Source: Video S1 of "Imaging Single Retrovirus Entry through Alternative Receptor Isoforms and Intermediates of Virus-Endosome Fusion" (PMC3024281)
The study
The authors label virus particles carrying the avian retrovirus envelope protein EnvA and film them on live CV-1 cells engineered to express one of two forms of the receptor TVA (transmembrane TVA950 or lipid-anchored TVA800), to study uptake and fusion.

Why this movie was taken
It is an example of the pH-sensing assay, on cells expressing TVA950. Virus was bound in the cold, then the cells were warmed to 37°C. Each particle can carry EcpH-TM (green, a pH-sensitive GFP in the viral membrane, strongly dimmed at mildly acidic pH and lost in background at about pH 6.2 or below) and Gag-mCherry (red, in the viral core, relatively insensitive to pH); not all particles carry both. The perinuclear area shows somewhat higher autofluorescence than the cell periphery. Single panel, 40× widefield, deconvolved. The clock, upper right, runs from 0 to 9 min 45 s, about 2 s per distinct frame; the caption sets zero at warming. No scale bar is given.

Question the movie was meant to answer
Does the pH around individual particles change after warming, when and how abruptly, and how do the particles move?

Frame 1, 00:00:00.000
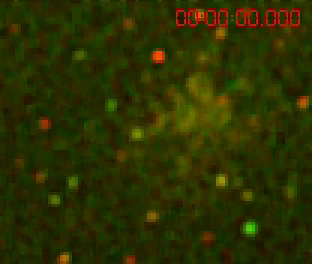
Single retrovirus particles are sitting on a CV-1 cell at the moment of warming, held probably by EnvA bound to TVA950 at the plasma membrane, because the preceding cold step allows binding but largely blocks endocytosis. Normally, a warmed cell takes up receptor-bound virus into endosomes, whose V-ATPases pump protons into the lumen. From other work, receptor binding at physiological temperature primes EnvA, and low pH then completes the refolding that fuses viral and endosomal membranes.

The experiment reads the acid step particle by particle. EcpH-TM, presumably facing outward from the viral envelope, should dim when the surrounding lumen acidifies, while Gag-mCherry keeps marking the core so that the particle can still be followed.

About twenty particles lie scattered, most of them away from the perinuclear area. Many still emit EcpH-TM signal, several together with Gag-mCherry, which fits near-neutral surroundings and a surface location, although one frame cannot exclude early uptake. The ratio differs widely: some show almost only EcpH-TM, others mainly Gag-mCherry. This probably reflects uneven label incorporation, so a mCherry-dominated particle is not evidence of acidification. The diffuse perinuclear patch is most likely autofluorescence rather than accumulated virus. Only later loss of EcpH-TM from a tracked, double-labelled particle would report a pH drop.

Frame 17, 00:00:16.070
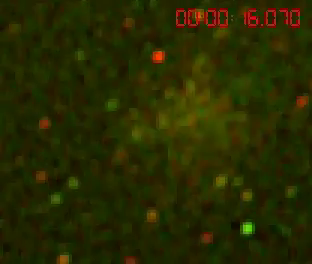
Most virus particles remain tethered where they bound, with no convincing sign of acidification 16 s after warming. The particles hold nearly the same positions relative to one another, and the brightest EcpH-TM particle shifts only slightly while staying bright, so its surroundings are still close to neutral. That restricted movement fits EnvA–TVA950 complexes held at the plasma membrane, although a newly formed, not yet acidified vesicle would look similar.

Several particles near the perinuclear area, including a double-labelled one at its edge, abruptly weaken at the end of the interval. They lose EcpH-TM and Gag-mCherry together while the autofluorescent patch blurs, and faint particles farther out stay visible or sharpen. A small focus change explains this better than a pH drop, which should spare Gag-mCherry. Such a short lag is expected: a particle must probably first be captured into an endocytic pit, pinched off and delivered to a compartment with active V-ATPases.

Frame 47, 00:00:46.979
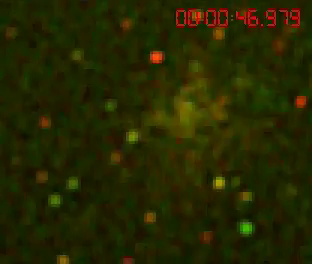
Most virus particles still appear to be held near where they bound, in surroundings that remain close to neutral 47 s after warming. The double-labelled particle at the edge of the perinuclear area recovers both EcpH-TM and Gag-mCherry within seconds, as does the one below that area. Their recovery together supports the earlier focus explanation and argues against acidification.

One EcpH-TM particle farther out stays faint, but it faded as its neighbours sharpened, and the brightest one blurred at the same moment. Both probably lie at a different height on the cell. Without clear Gag-mCherry signal, that faint particle cannot report pH reliably.

Much of the small displacement is shared, so it reflects cell or stage drift. The perinuclear-edge particle shifts slightly more than its neighbours, perhaps by local membrane movement, but none makes a long, directed run like motor transport along microtubules. Particles may therefore still be awaiting uptake, or sit in young vesicles that have not yet acidified; the signals cannot separate these.

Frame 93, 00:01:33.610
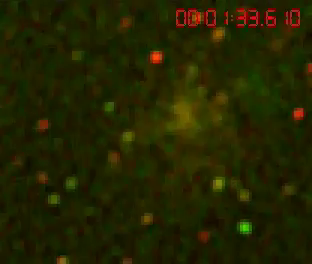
One mCherry-dominated particle on the far side of the perinuclear area has probably begun to be moved by the cell. It barely moves for about half a minute, then starts to shift near 1 min 25 s and covers several times its earlier wander by 1 min 33 s. Its neighbours do not follow, so shared drift cannot explain this. It travels roughly past the perinuclear area rather than toward it. A motor carrying a new endocytic vesicle would fit, but so would actin- or membrane-driven movement at the surface, and with almost no EcpH-TM it cannot report whether it has been internalised or acidified.

No double-labelled particle shows acidification. The two below the perinuclear area end with relatively less Gag-mCherry, the opposite of what a pH drop predicts, and the one at its edge dims in both labels while creeping slightly. The brightest EcpH-TM particle remains bright. Those surroundings therefore probably remain near neutral.

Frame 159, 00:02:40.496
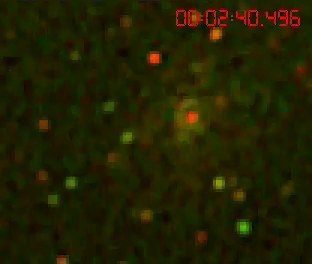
The cell has now very probably internalised the mobile mCherry-dominated particle and hauled it inward. After its earlier sideways shift, the particle makes a quick run within about 2 s near 1 min 48 s, then almost stalls for more than half a minute. From about 2 min 23 s it crosses a distance of some six particle widths in roughly 6 s, reaching the perinuclear area by 2 min 29 s, and stays there.

Fast runs separated by a long pause fit dynein carrying a vesicle along microtubules toward their organising centre; surface drift or actin flow would be slower and smoother. Its Gag-mCherry weakens midway and recovers on arrival, suggesting a change of height, not loss of the core. With little EcpH-TM, it still cannot report lumen pH.

Most other particles stay tethered, and the brightest EcpH-TM particle remains bright. The right-hand one of the double-labelled pair below the perinuclear area shifts slightly and leans toward Gag-mCherry at the end, but its ratio has fluctuated, so acidification is not established.

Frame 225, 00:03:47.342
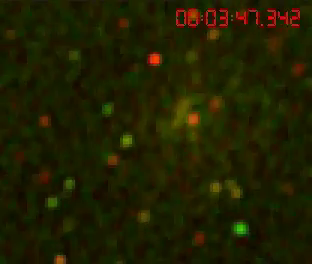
Two double-labelled particles far out on the cell probably enter slowly acidifying compartments. One lies beside the two outer EcpH-TM-rich particles, the other on the opposite side beyond the double-labelled pair. From about 2 min 40 s their EcpH-TM fades progressively, by 3 min 40 s to roughly one fifth in the first and just over a third in the second, while most of their Gag-mCherry persists. Both labels dip together at first, so a height change adds to the start, but the later loss is selective. The two EcpH-TM-rich particles next to the first keep their signal, which argues against bleaching.

Neither makes a long run, so this probably reports a lumen losing pH over a minute or so. From other work, virus-carrying endosomes mature either by gradually gaining early-endosome markers or by merging with an existing endosome, and EcpH loss closely tracks the gain of Rab5 (PMC4065388). A slow fade would fit gradual maturation, although no endosome marker is imaged here.

The double-labelled particle at the perinuclear edge nearer the second of these fluctuates in brightness but keeps both labels. The hauled-in particle stays parked. The right-hand particle of the pair keeps both labels, its partner dims in both, and the brightest EcpH-TM particle remains bright, so particles are not acidifying in synchrony.

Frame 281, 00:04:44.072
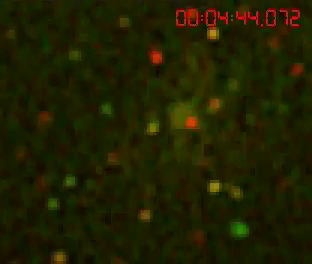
The cell has begun hauling a second particle inward, and this one still carries EcpH-TM. It is the tethered double-labelled particle beside the perinuclear area, which holds its place until about 4 min 36 s. Within roughly 2 s it then covers about a third of the distance to the parked particle, and it creeps on to almost half by 4 min 44 s, while its neighbours barely move. This abrupt, inward hop most simply fits dynein pulling a newly formed endocytic vesicle along a microtubule, though rapid surface movement is not excluded. Its EcpH-TM signal persists with Gag-mCherry, so its surroundings remain above about pH 6.2. If it is inside a vesicle, transport has started before strong acidification, making it the particle to follow for a drop.

The two outer particles whose EcpH-TM was fading now show almost none, while Gag-mCherry remains, so their compartments have probably stayed acidic. The one beside the outer EcpH-TM-rich particles shifts by about a particle width near 4 min, after most of its loss.

The double-labelled particle at the opposite perinuclear edge keeps both labels. The hauled-in particle stays parked, apart from a slight shift. The brightest EcpH-TM particle blurs only at the end, as others sharpen, which suggests a height change rather than acidification.

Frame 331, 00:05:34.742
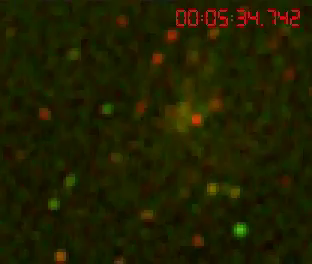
The endosome carrying the second hauled-in particle has very probably acidified, the first abrupt pH drop in this movie. After waiting part-way in, the particle makes a second quick run near 4 min 54 s to the edge of the perinuclear area. It still carries both labels there at 4 min 58 s, but by 5 min only Gag-mCherry remains, at the same spot and at similar strength. Defocus would not remove one label selectively, so the lumen very probably reached about pH 6.2 or below within roughly 2 s. The drop comes some 22 s after the first inward hop and about 4 s after arrival, so transport preceded strong acidification. V-ATPase pumping, or fusion with an already acidic endosome, could both produce so sudden a loss; in other work EcpH loss usually coincides with Rab5 arrival (PMC4065388). EcpH-TM has not clearly returned at the end, although the particle has dimmed. Viral fusion is not shown.

Another mCherry-dominated particle dashes in to the perinuclear edge at about 4 min 52 s to 4 min 54 s and is hard to follow after about 5 min 6 s. An mCherry-dominated spot farther out resolves into two particles, which meet and separate again before one moves outward. This fits bidirectional motor transport.

The brightest EcpH-TM particle stays bright and tethered, so acidification follows each particle's own uptake.

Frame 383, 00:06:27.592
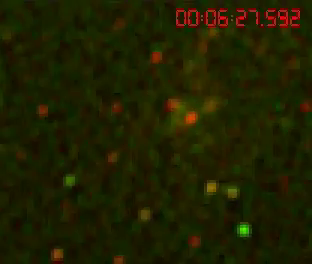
A second compartment has very probably acidified abruptly, this time far out on the cell. The outer of the two EcpH-TM-rich particles stays tethered and steady until about 6 min 18 s, then hops nearly two particle widths, still with EcpH-TM at 6 min 22 s. About 2 s later EcpH-TM is gone while its weaker Gag-mCherry remains at the new position. The nearby EcpH-TM particle and the brightest one keep their signal, which argues against bleaching or defocus. A short move followed within seconds by acidification fits a newly internalised vesicle reaching, or becoming, an acidic endosome.

The EcpH-TM particle beside the perinuclear area also vanishes within a few seconds, near 6 min 24 s. An mCherry-dominated particle that had moved outward, with brief reversals, lies right beside it by then. Its own Gag-mCherry is too weak to separate from that neighbour, so acidification cannot be told from detachment or a height change.

The endosome carrying the second hauled-in particle has probably stayed acidic: an mCherry-dominated particle remains at the near edge of the perinuclear area without clear EcpH-TM recovery. Its identity is not certain, because another mCherry-dominated particle ran toward this area and was lost by about 5 min 55 s. The double-labelled pair keeps EcpH-TM, so its surroundings have not strongly acidified.

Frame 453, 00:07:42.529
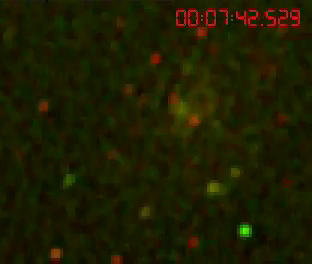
Another compartment, on the far side of the perinuclear area, has very probably acidified abruptly. Its double-labelled particle makes a short excursion and returns, still with both labels at 6 min 42 s. About 1 to 2 s later only Gag-mCherry is left at the same position, and it stays so while the particle moves on. A second, fainter mCherry-dominated particle remains separately visible beside it, so this is not one particle mistaken for the other.

The cell has also begun transporting the right-hand particle of the double-labelled pair. It stays beside its partner until about 7 min 32 s, hops, pauses for some 6 s, then hops again near 7 min 40 s, still with both labels. As with the second hauled-in particle, movement precedes strong acidification; surface motion remains possible.

Two mCherry-dominated particles move in steps with pauses, fitting saltatory motor transport. The EcpH-TM signal rising beside the mCherry-dominated particle at the perinuclear edge is offset and probably autofluorescence, not lumen neutralisation.

The remaining outer EcpH-TM particle fluctuates only modestly. The particle that hopped away from it stays mCherry-dominated, which supports a lasting pH drop there. The brightest EcpH-TM particle remains tethered and bright, still in near-neutral surroundings.

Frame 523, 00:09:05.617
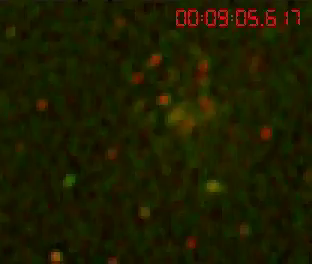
Two more compartments have very probably acidified, one after transport and one almost in place. The right-hand particle of the pair doubles back, passes close beside its partner near 7 min 53 s, and jumps inward by 7 min 57 s. It hovers there with both labels until 8 min 8 s; about a second later EcpH-TM is gone, while Gag-mCherry persists at the same spot until about 8 min 41 s and is then lost from view. Only during the jump do the labels separate, because they were recorded one after the other. The drop comes some 35 s after it left its partner.

The brightest EcpH-TM particle follows. It is at full strength at 8 min 46 s, falls to about a quarter by 8 min 48 s, then declines more slowly to mainly weak Gag-mCherry by 9 min 6 s. The core signal, previously masked, stays in place, and nearby particles keep their labels, so defocus, detachment or bleaching fits poorly. It barely moves, so uptake and acidification need no long inward run. Its long near-neutral phase was probably dominated by waiting for internalisation, with most of the acid step itself taking about 2 s.

The partner left from the pair keeps EcpH-TM, so neighbours still acidify independently. On the far side of the perinuclear area, mCherry-dominated particles move inward haltingly with apparent reversals, fitting bidirectional motor transport.

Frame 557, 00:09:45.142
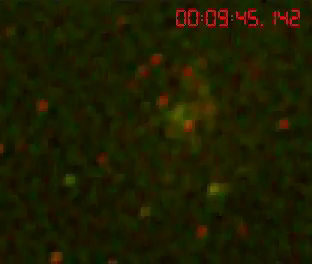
The cell keeps moving mCherry-dominated particles in both directions, most simply as endosomes switching between dynein and kinesin. One on the far side of the perinuclear area shifts outward by 9 min 18 s, then swings sideways and back inward. Another, farther out, advances away from the perinuclear area, backs up near 9 min 26 s, then resumes. A third closes on a neighbour until the two are unresolved at 9 min 39 s, then reappears separately 6 s later, so they probably passed or touched rather than staying joined.

No bright EcpH-TM returns at the recently acidified particle, which supports a lasting pH drop. The double-labelled particle left from the pair keeps both labels, while the outer EcpH-TM particle dims somewhat but remains visible. Nearly ten minutes after warming, near-neutral and probably acidic surroundings still coexist: acidification is asynchronous, abrupt for most particles that showed it but slow for two, and can occur with or without a preceding run. These signals do not show whether any core has fused into the cytosol.

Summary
Retrovirus particles bound to a CV-1 cell, presumably through EnvA and TVA950, enter acidic compartments one at a time after warming. As the lumen acidifies, EcpH-TM dims while Gag-mCherry still marks the core. For about the first 75 s, particles stay mostly tethered and those with EcpH-TM remain near neutral. An mCherry-dominated particle is hauled into the perinuclear area between 1 min 25 s and 2 min 29 s in two fast runs separated by a pause of about half a minute, most likely by dynein. From about 2 min 40 s, two double-labelled particles far out lose EcpH-TM slowly, over one to two minutes. Five others then lose it within about 1 to 3 s: one just after reaching the perinuclear edge (near 4 min 59 s), one far out just after a short hop (6 min 22 s), one on the far side of the perinuclear area (6 min 43 s), one of a double-labelled pair after several hops (8 min 9 s), and the brightest, almost in place (8 min 47 s). At 9 min 45 s some particles keep EcpH-TM, so entry remains asynchronous. Priming of EnvA by receptor and fusion by low pH are known from other work; fusion is not shown here.

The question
The movie answers it: pH around individual particles does drop, to about 6.2 or below, from roughly 3 to 9 min after warming. Five drops are abrupt (compare 4 min 58 s with 5 min; 6 min 22 s with 6 min 24 s; 6 min 42 s with 6 min 43 s; 8 min 8 s with 8 min 9 s; 8 min 46 s with 8 min 49 s), each after minutes near neutral and with Gag-mCherry kept. Two are gradual (compare 2 min 40 s with 3 min 40 s and 4 min 40 s). Movement ranges from tethering to rapid runs, pauses and reversals. Four abrupt drops follow a run, hop or short excursion by seconds to about half a minute; the fifth occurs almost in place, as do the slow ones. One further loss, near 6 min 24 s, is ambiguous because an mCherry-dominated particle lies beside it. Internalisation has no separate marker, so the delay from uptake to acidification stays unknown.

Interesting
First, the losses fall into two classes, a step of seconds and a fade of a minute or more. Other work describes two routes of endosome maturation, merger with an existing endosome or gradual gain of early markers, with EcpH loss tied to Rab5 arrival (PMC4065388). The step may be merger, the fade slow maturation. Confidence in the two speeds is good, in the cause low. Imaging Rab5 with both labels would test it; bafilomycin would confirm the pump's role.

Second, abrupt drops tend to come soon after movement, yet the brightest particle needs none. Movement may mark uptake, or carry the vesicle to an acidic partner. Confidence is moderate, from five particles. Nocodazole or dynein inhibition, with many double-labelled particles tracked, would separate these.

Third, several mCherry-dominated particles lie in or near the perinuclear area at 9 min 45 s, more than at the start. Endosomes may be converging on the microtubule-organising centre. Confidence is moderate, because particles change focus and identities are sometimes lost. Some may already be acidified and others may simply lack EcpH-TM; adding ammonium chloride should restore EcpH-TM only in the first kind, and labelled centrosomes would test the convergence.

